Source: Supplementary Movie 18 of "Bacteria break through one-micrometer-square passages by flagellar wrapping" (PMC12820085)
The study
The authors examine how bacteria with flagella at the cell pole, including the stinkbug gut symbiont Caballeronia insecticola and its relative Burkholderia anthina, move in narrow passages. They combine fluorescence imaging, mechanical simulation and genetics, and ask what part the hook plays, the roughly 60 nm structure joining the flagellar motor to the filament.

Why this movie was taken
To set simulations beside real cells during switchbacks (reversals of swimming direction). Four panels. Left: computed cells, grey body and blue helical filament (the flagellar bundle treated as one elastic helix, motor turning clockwise), with a flexible hook (top) or a rigid hook (bottom). The green dot on the body is not explained. Right: fluorescence of C. insecticola (top) and B. anthina (bottom); an amine-reactive dye labels both cell body and filaments, shown in grey. No strain modification is stated. No clock or scale bar is printed; frame interval, medium and exact simulation parameters are not stated for this movie.

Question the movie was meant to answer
What do the filament and cell body do during a switchback in each model and each species, and how do they compare?

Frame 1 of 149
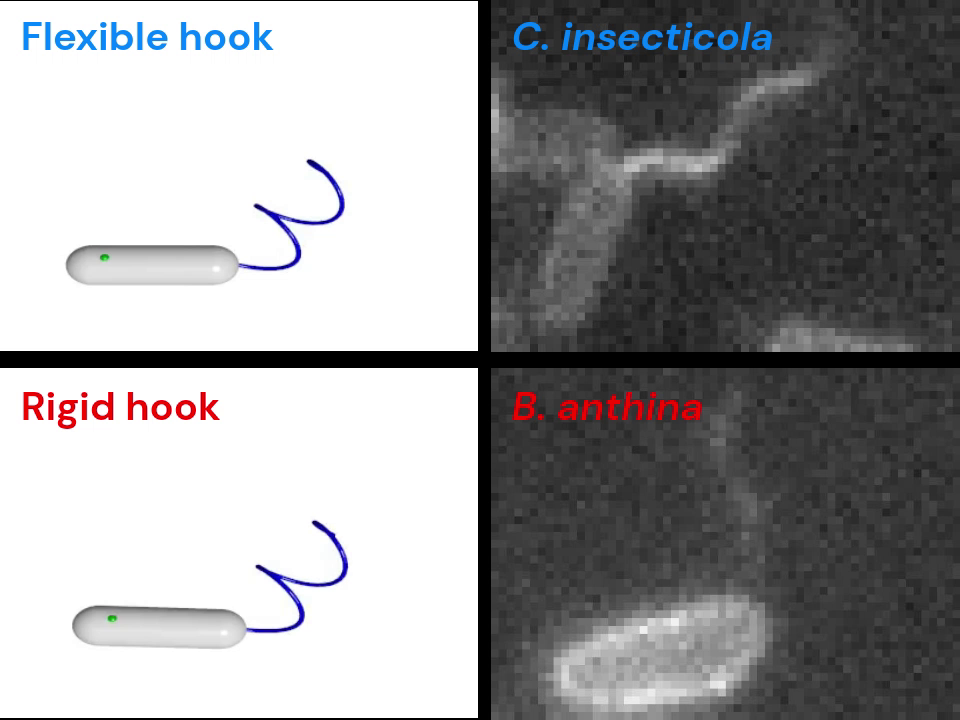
Each of these bacteria swims by turning helical flagellar filaments at one pole. A motor in the envelope generates the torque, and the hook passes it to the filament while acting as a bendable joint. The turning helix pushes or pulls the body, which counter-rotates, and reversing the motor reverses the thrust: a switchback. In other polar flagellates, such as *Pseudomonas putida*, a left-handed bundle turning clockwise can fold back and wrap around the body [PMC5711944]. The movie asks whether hook stiffness decides if that happens, by setting two models beside two species. The two models match companion simulations of this study that differ in hook stiffness and also in how easily the filament twists relative to bending, so a difference between them need not come from the hook alone.

For now, no filament is wrapped. Both model cells begin in nearly the same state, the helix standing off the pole and tilted away from the body axis. The *C. insecticola* cell holds a wavy bundle out from its upper pole, at a marked angle to its body, next to a neighbouring cell. *B. anthina*, its surface strongly dye-labelled, extends a much fainter filament, steeply angled from one pole; it probably lies partly out of focus, so its shape is less certain. These angles suggest bending near the base, but one still frame cannot show which way either motor turns or whether the hook itself is bent.

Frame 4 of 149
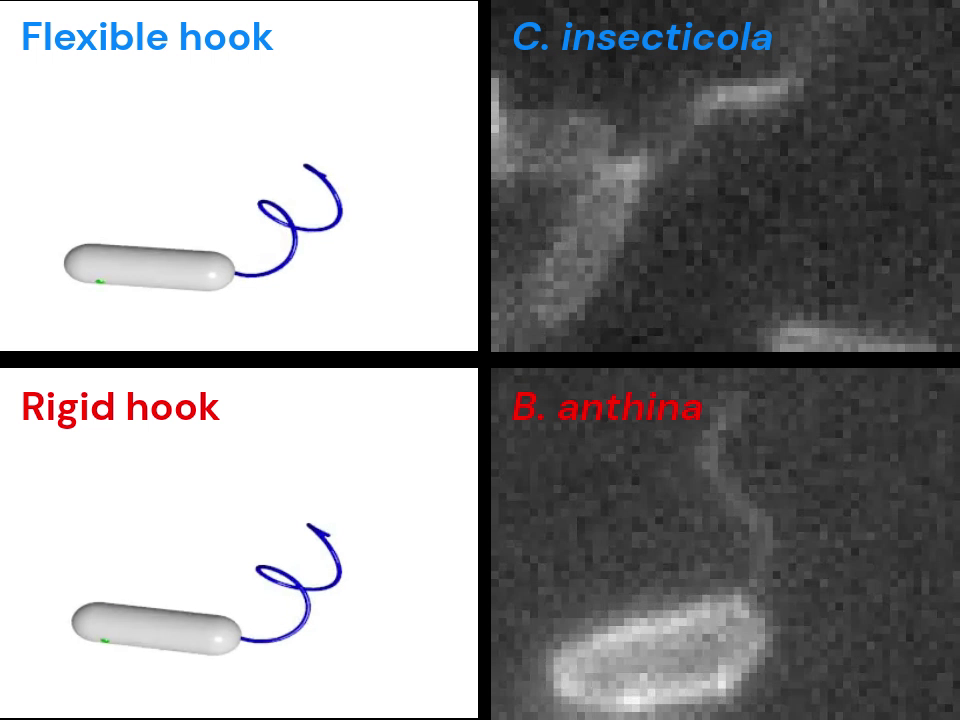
Filament rotation is now visible, but nothing has begun to wrap. In both models, the motor turns the helix one way and the body counter-rotates: the dot on the body moves from its upper face to its lower edge, so it serves as a roll marker. Each body also tilts slightly, as expected when an off-axis helix loads the pole sideways. The two hooks still behave almost alike, probably because the bending load has not yet built up enough to separate them.

In *C. insecticola*, the bends of the bundle shift stepwise toward the cell, and the segment next to the pole shortens until it almost merges with it. Inward-travelling waves would fit a left-handed helix turning clockwise, which pulls on its base, though handedness is not shown and sparse sampling could mislead. The body swings slightly, with its flagellated pole moving toward the bundle. The *B. anthina* filament now shows clearer bends, probably from rotation or better focus, and still stands off the pole while the body barely moves.

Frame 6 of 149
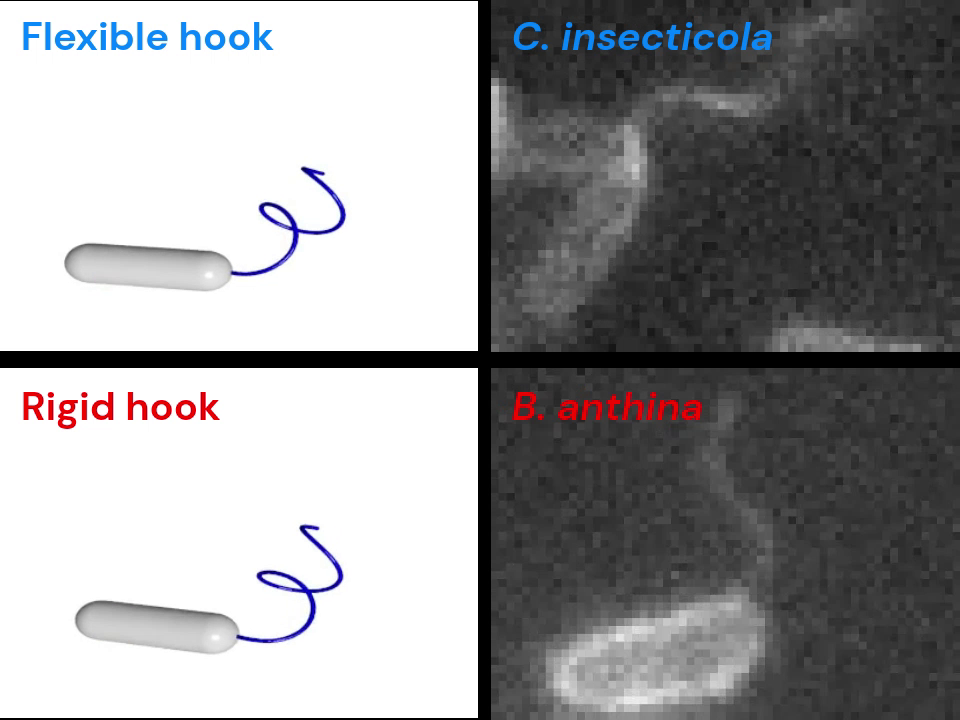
The *C. insecticola* motor is still turning its bundle, and the part nearest the cell now bends sharply. The bundle rises from the pole, arches over and dips before running outward, where it previously followed a straighter, fainter path to its bright segment. The flank next to the flagellated pole also brightens into a narrow strip. This could be the base of the filament starting to lie against the body, as an early wrap would require, but the body's own stained edge rolling into focus would look the same. Most of the bundle still points away, so the cell is not yet wrapped.

Both model bodies keep counter-rotating, carrying the dot out of sight, while their helices stay off the pole. Both bodies look slightly shorter, probably because each tilts in depth, so the two models have not yet parted. *B. anthina* keeps nearly the same filament shape and body position, suggesting slow or paused rotation, or near-whole turns between frames.

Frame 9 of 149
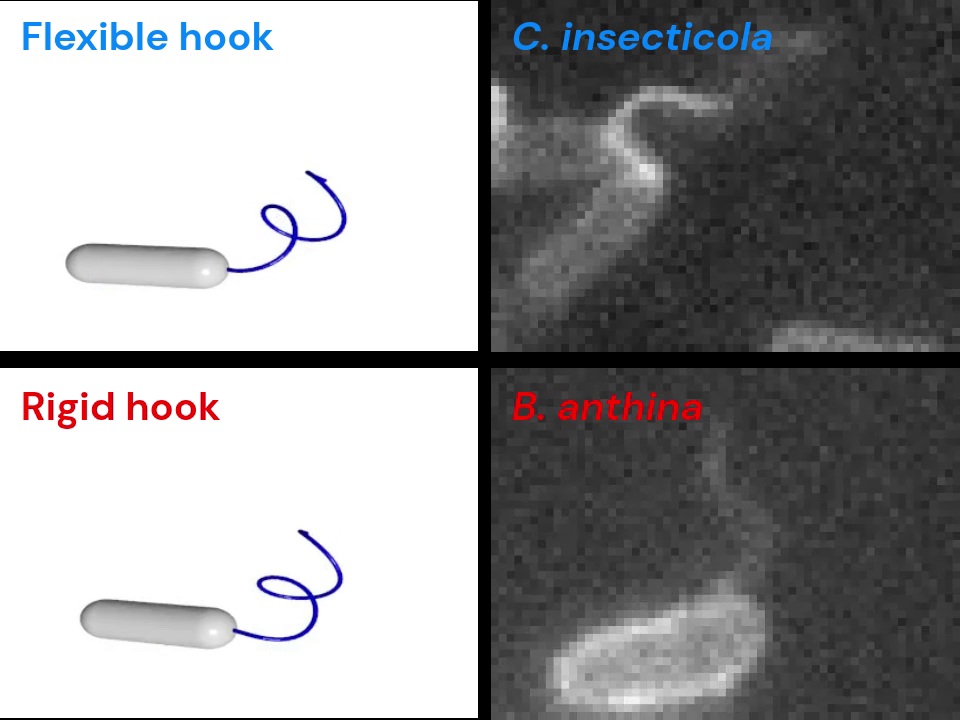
The *C. insecticola* bundle now bends hard at its base, the kind of deformation that could precede wrapping. The segment that lay along the pole's edge swings across the pole, leaves it roughly at right angles to the body, then arches back outward. This corrects my earlier reading: the bright strip was probably the bundle's base seen at the pole, not filament settling on the flank, which has since dimmed. The outer bend also shifts toward the cell, consistent with a turning helix drawing in on its base, and the pole moves slightly the opposite way, as a reaction force would predict. The hook is too small to resolve, so the bend may be shared between hook and filament.

In *B. anthina*, the filament base shifts slightly and the filament dims, suggesting some rotation or movement out of focus, while the body holds still. Both models roll and tilt only slightly, their helices still off the pole, so hook stiffness has not yet separated them.

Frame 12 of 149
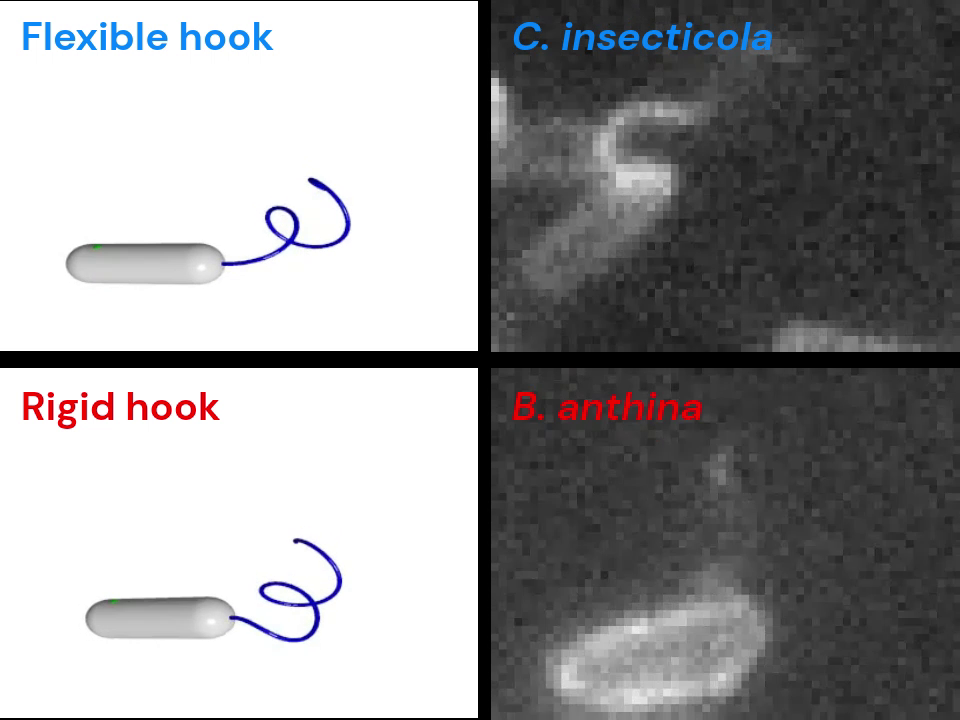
The *C. insecticola* motor keeps drawing its bundle in, and the innermost part now seems to lie across the cell pole, which could be the first step toward a wrap. The bright band at the pole widens until it spans the body, and the arch beyond it moves closer to the cell. Stain from filament and pole overlapping probably makes the band so bright, although a segment pointing along the line of sight would look similar. The filament has not advanced along the flank, so wrapping is not established.

The dot returns along the upper edge of both model bodies, having earlier passed over the lower edge and out of sight, so each has probably rolled close to one full turn. Both bodies level out. The rigid-hook filament now dips more sharply as it leaves the pole, a first small difference, but both helices still project outward.

The *B. anthina* filament fades to a spot and a short basal stub, its visible outer part slightly nearer the cell. This suggests it is turning or tilting out of focus, while the body stays put.

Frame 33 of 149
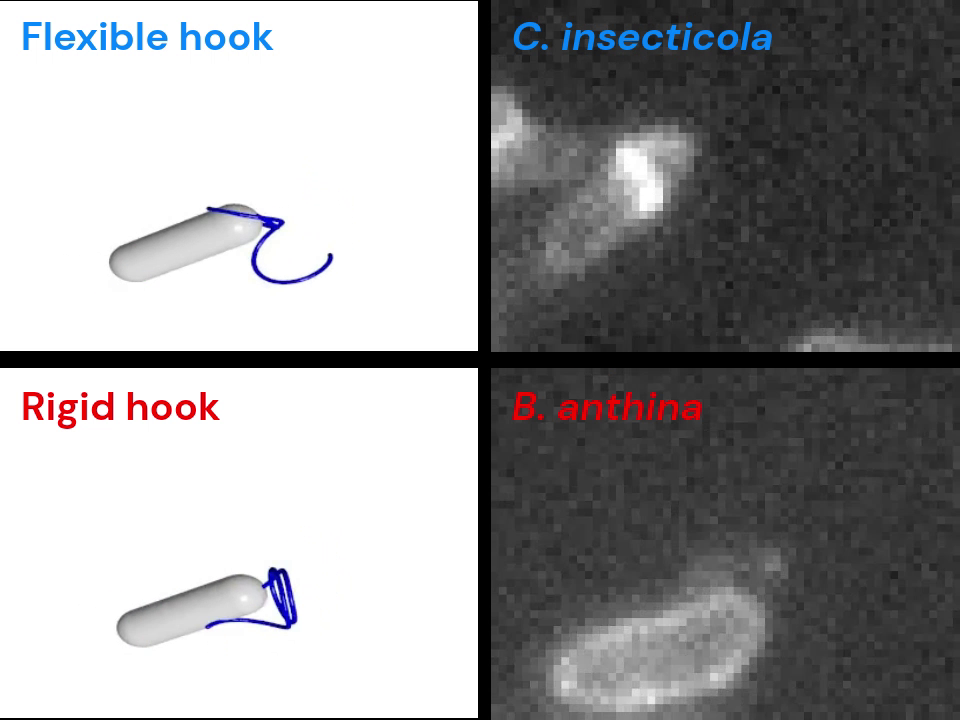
The *C. insecticola* motor has drawn in its whole bundle, and the filament has very probably begun to wrap. The bundle no longer projects beyond the cell; bright stain gathers on the flagellated end, at times resolving into two separated oblique bands, as turns of a coil around the body would. The band now crosses behind a dimmer tip, which supports the earlier hint of a first wrapping step, though focus hides the far side. Roughly the trailing half of the body is still bare.

The two models now separate. The flexible hook lets the filament base swing out into a loop that folds back over the pole, while the outer helix still projects. The model with the rigid hook collapses its helix into closely stacked turns beside the pole; its end reaches under the body without encircling it. A joint that yields little probably contributes, but a filament that twists more easily could also let it coil up on itself: in a companion simulation, an equally stiff hook with a filament more resistant to twist still ends with turns around the front of the body.

*B. anthina* resembles this second outcome. Its filament shortens and drops onto the pole at about the same time as the *C. insecticola* bundle is drawn in, then shows as faint patches, often a pair of spots side by side, as a compact loop seen edge-on would. No band crosses the body, although defocus hides the shape.

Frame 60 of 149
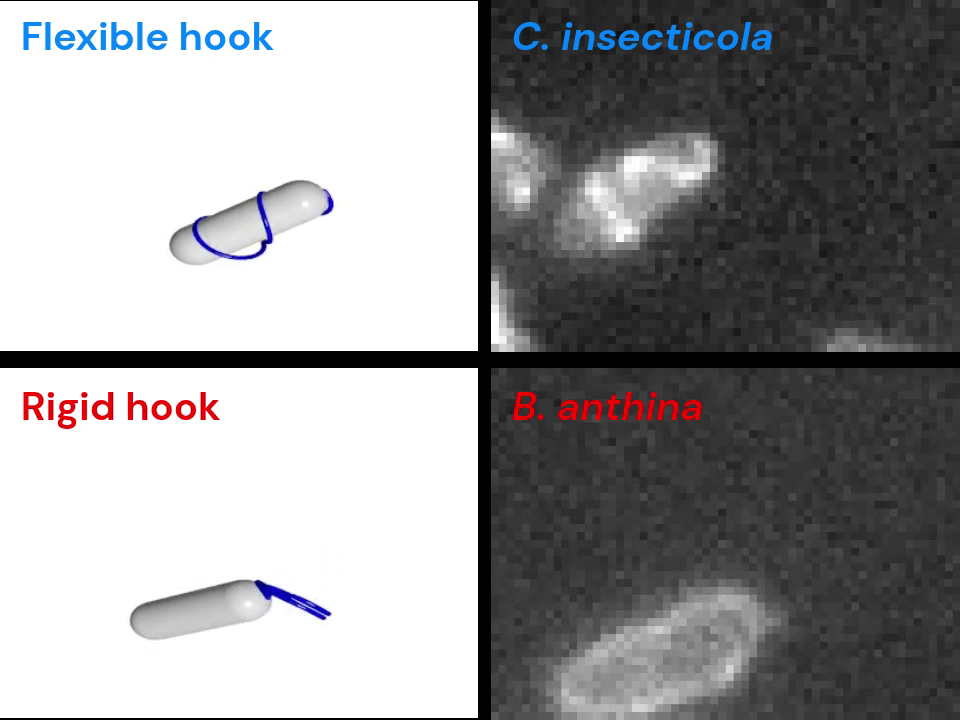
The *C. insecticola* filament has now wrapped around its own cell body, and the wrap is lengthening from the flagellated pole toward the opposite pole. The stained bands, previously crowded at one end, form a zigzag down most of the flank, leaving only the far end bare. The bands keep changing position, so the coil is probably still turning, with the motor feeding filament around the body.

The flexible-hook model behaves alike: its loop has folded right over the pole, and its turns reach nearly to the far end. Its body also advances steadily, flagellated pole first, as expected if the wrapped helix works like a screw thread. The real cell shifts little, and its neighbours shift too, so its propulsion cannot be judged.

With a rigid hook, the filament stays a compact coil swinging beside the pole, and the body hardly advances. *B. anthina* likewise shows no bands across its body, only a faint nub at the pole. This supports failure to wrap, but its filament is too dim to confirm stacked coils.

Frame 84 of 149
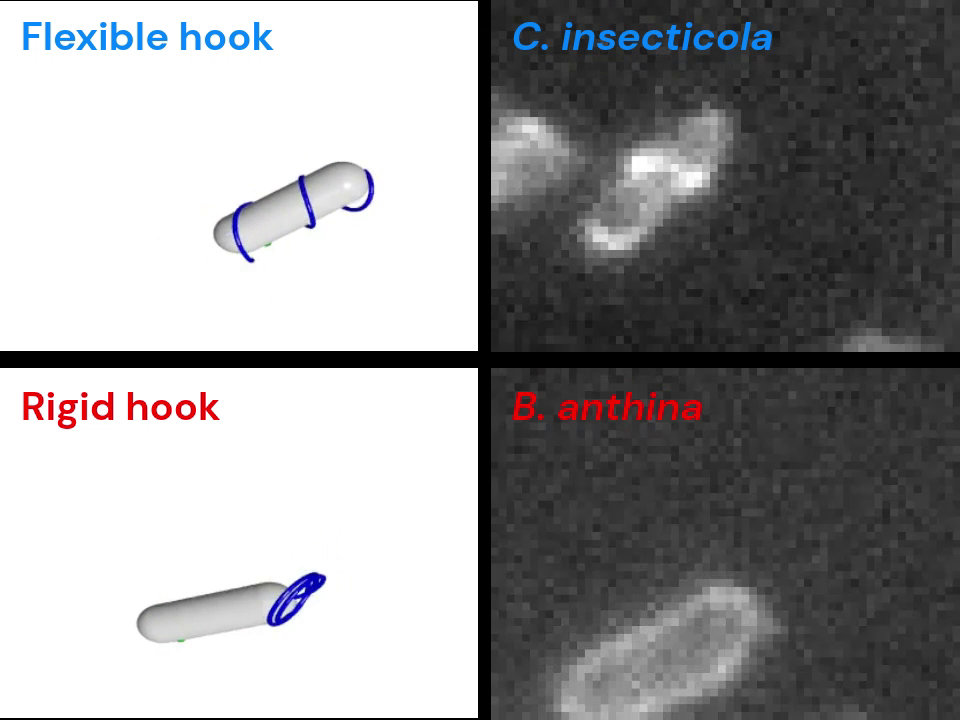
The *C. insecticola* motor is now turning a fully formed wrap. Each stained band emerges near the flagellated pole, travels along the flank and reaches the opposite pole, while another follows about half a body length behind; a similar pattern returns after roughly 11 frames. Such backward-travelling waves should push fluid toward the far pole and drive the cell flagellated pole first. The cell does move that way, though slowly, by about an eighth of a body length. In models of related bacteria, wrapped cells also swim very slowly [PMC9021275], so slow progress need not mean that contact holds this cell back.

The bare end seen earlier stayed bare through several rotations and has only now been covered, so the wrap really did lengthen until it reached the far pole.

The flexible-hook model stays wrapped and keeps advancing, flagellated pole first. With a rigid hook, the stacked coil still sweeps around beside the pole and the body barely progresses, so rotation persists but probably yields little useful thrust. *B. anthina* also makes no headway, with a faint nub flickering at its pole and no travelling bands, consistent with a filament that remains unwrapped.

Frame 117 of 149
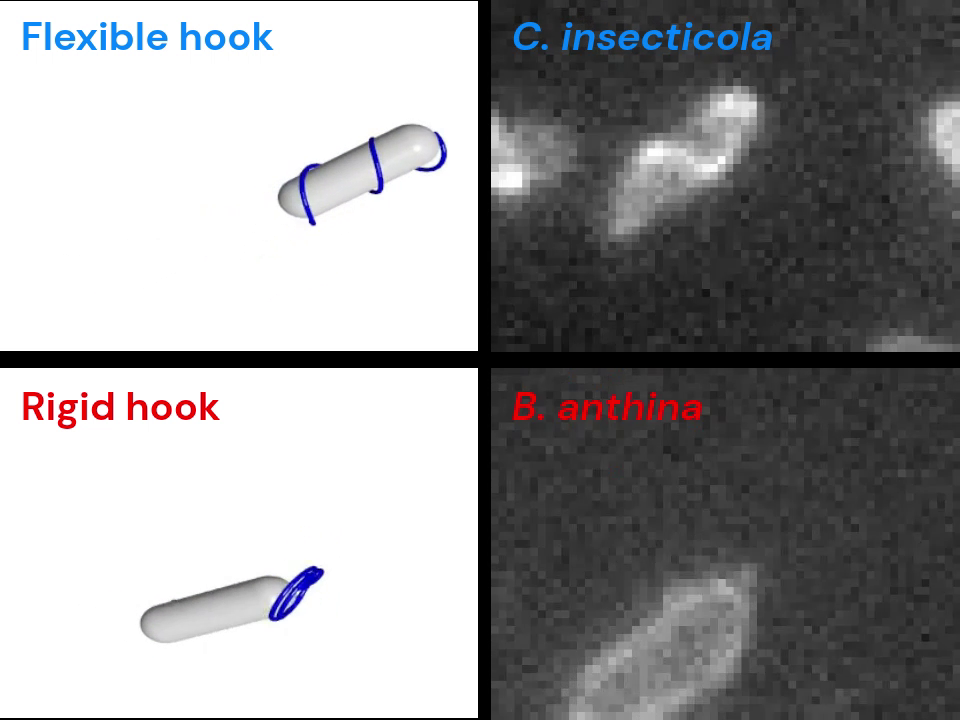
The *C. insecticola* motor keeps turning a stable wrap: bands still travel from the flagellated pole to the opposite end and recur after about 11 frames, as before, so motor speed and load have probably not changed much. The cell has moved about a seventh of a body length further along its own axis, flagellated pole first, the direction in which the wrap should drive it. Neighbours do not share this motion: one enters the field ahead of this cell and moves against its heading. Uniform drift therefore does not explain the advance, and thrust from the wrap is the likelier cause.

The flexible-hook model, with the same filament arrangement, advances about half a body length. The rigid-hook coil still sweeps around its pole while its body stays almost in place, so torque alone does not produce progress; the filament must be arranged along the body.

*B. anthina* pivots by about 10 degrees to a steeper angle without clear forward progress. A small nub persists at its pole and no bands cross the body. Sideways force from an unwrapped filament could cause the pivot. In a wider recording of the same cell its other pole lies against a neighbour, so contact could also turn a weak push into a pivot and hold it back.

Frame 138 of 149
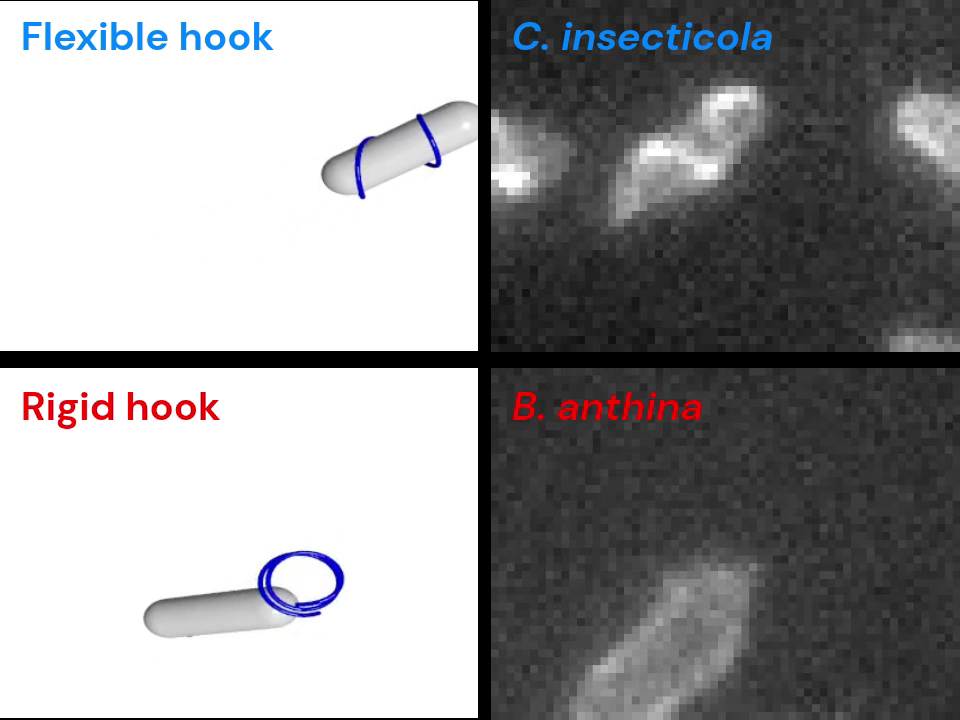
The flagellar motor in *C. insecticola* is still turning a stable wrap: bands travel from the flagellated pole to the opposite end, recurring about every 11 frames. The cell advances only slightly, still flagellated pole first, while its neighbours move differently from each other and from it, which argues against a shared drift.

The flexible-hook model is also in a steady state. It advances nearly a third of a body length, its flagellated pole now leaving the field, at roughly its earlier pace, so rotation of the wrapped filament keeps converting torque into thrust.

With a rigid hook, the coil turns from edge-on to face-on as it sweeps around the pole, showing closely packed loops that never encircle the body. The body wobbles and rolls but hardly progresses, probably because a compact ring pushes little fluid along the cell axis.

*B. anthina* keeps pivoting slowly in the same sense, by a few degrees, without moving forward and without crossing bands. That resembles the rigid-hook model, but its filament shape is unresolved, and these species could differ in more than hook stiffness.

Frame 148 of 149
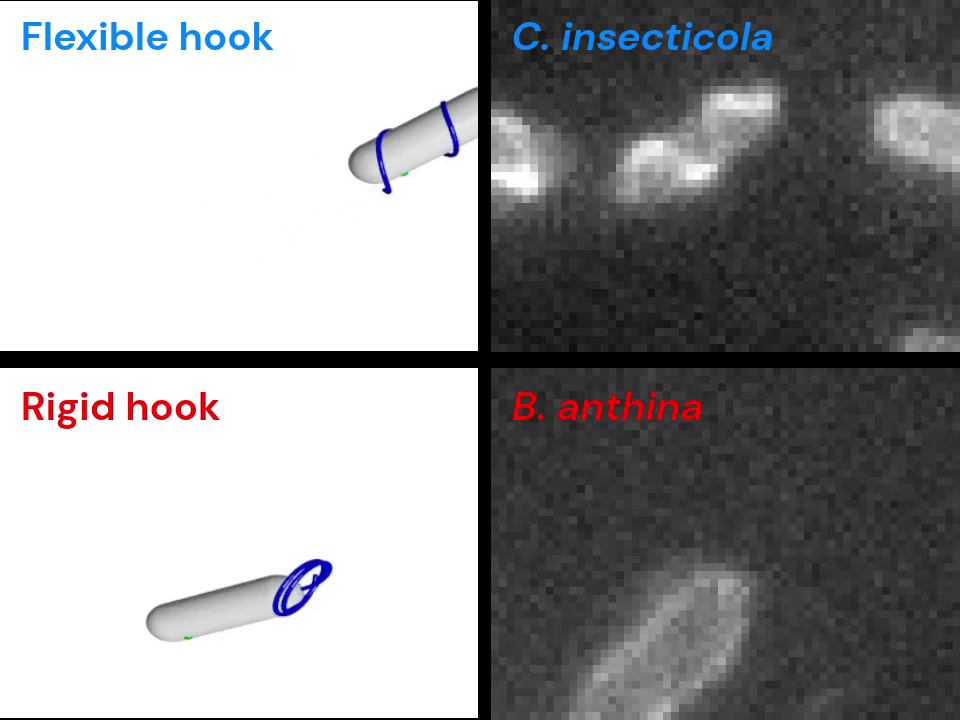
The switchback ends in two lasting states, with no unwrapping before the movie closes. The *C. insecticola* motor sends one band of the wrap to the far pole while the next replaces it mid-body, and the starting pattern nearly returns within about 8 to 10 frames, close to the earlier period. The visible ends of the cell shift with each pass, so small displacements partly reflect this rotation or body wobble and cannot measure thrust.

The flexible-hook cell advances about another fifth of a body length, its filament tip briefly sweeping past the trailing pole. With a rigid hook, the coil swings from above the pole to below and back across it; the body tilts in response without progressing. The roll marker reappears in both, so each body still counter-rotates, but only the wrap gives sustained propulsion.

*B. anthina* barely moves and shows no crossing bands. This fits a stiffer hook preventing wrapping, but neither its hook stiffness nor a stacked coil is shown here.

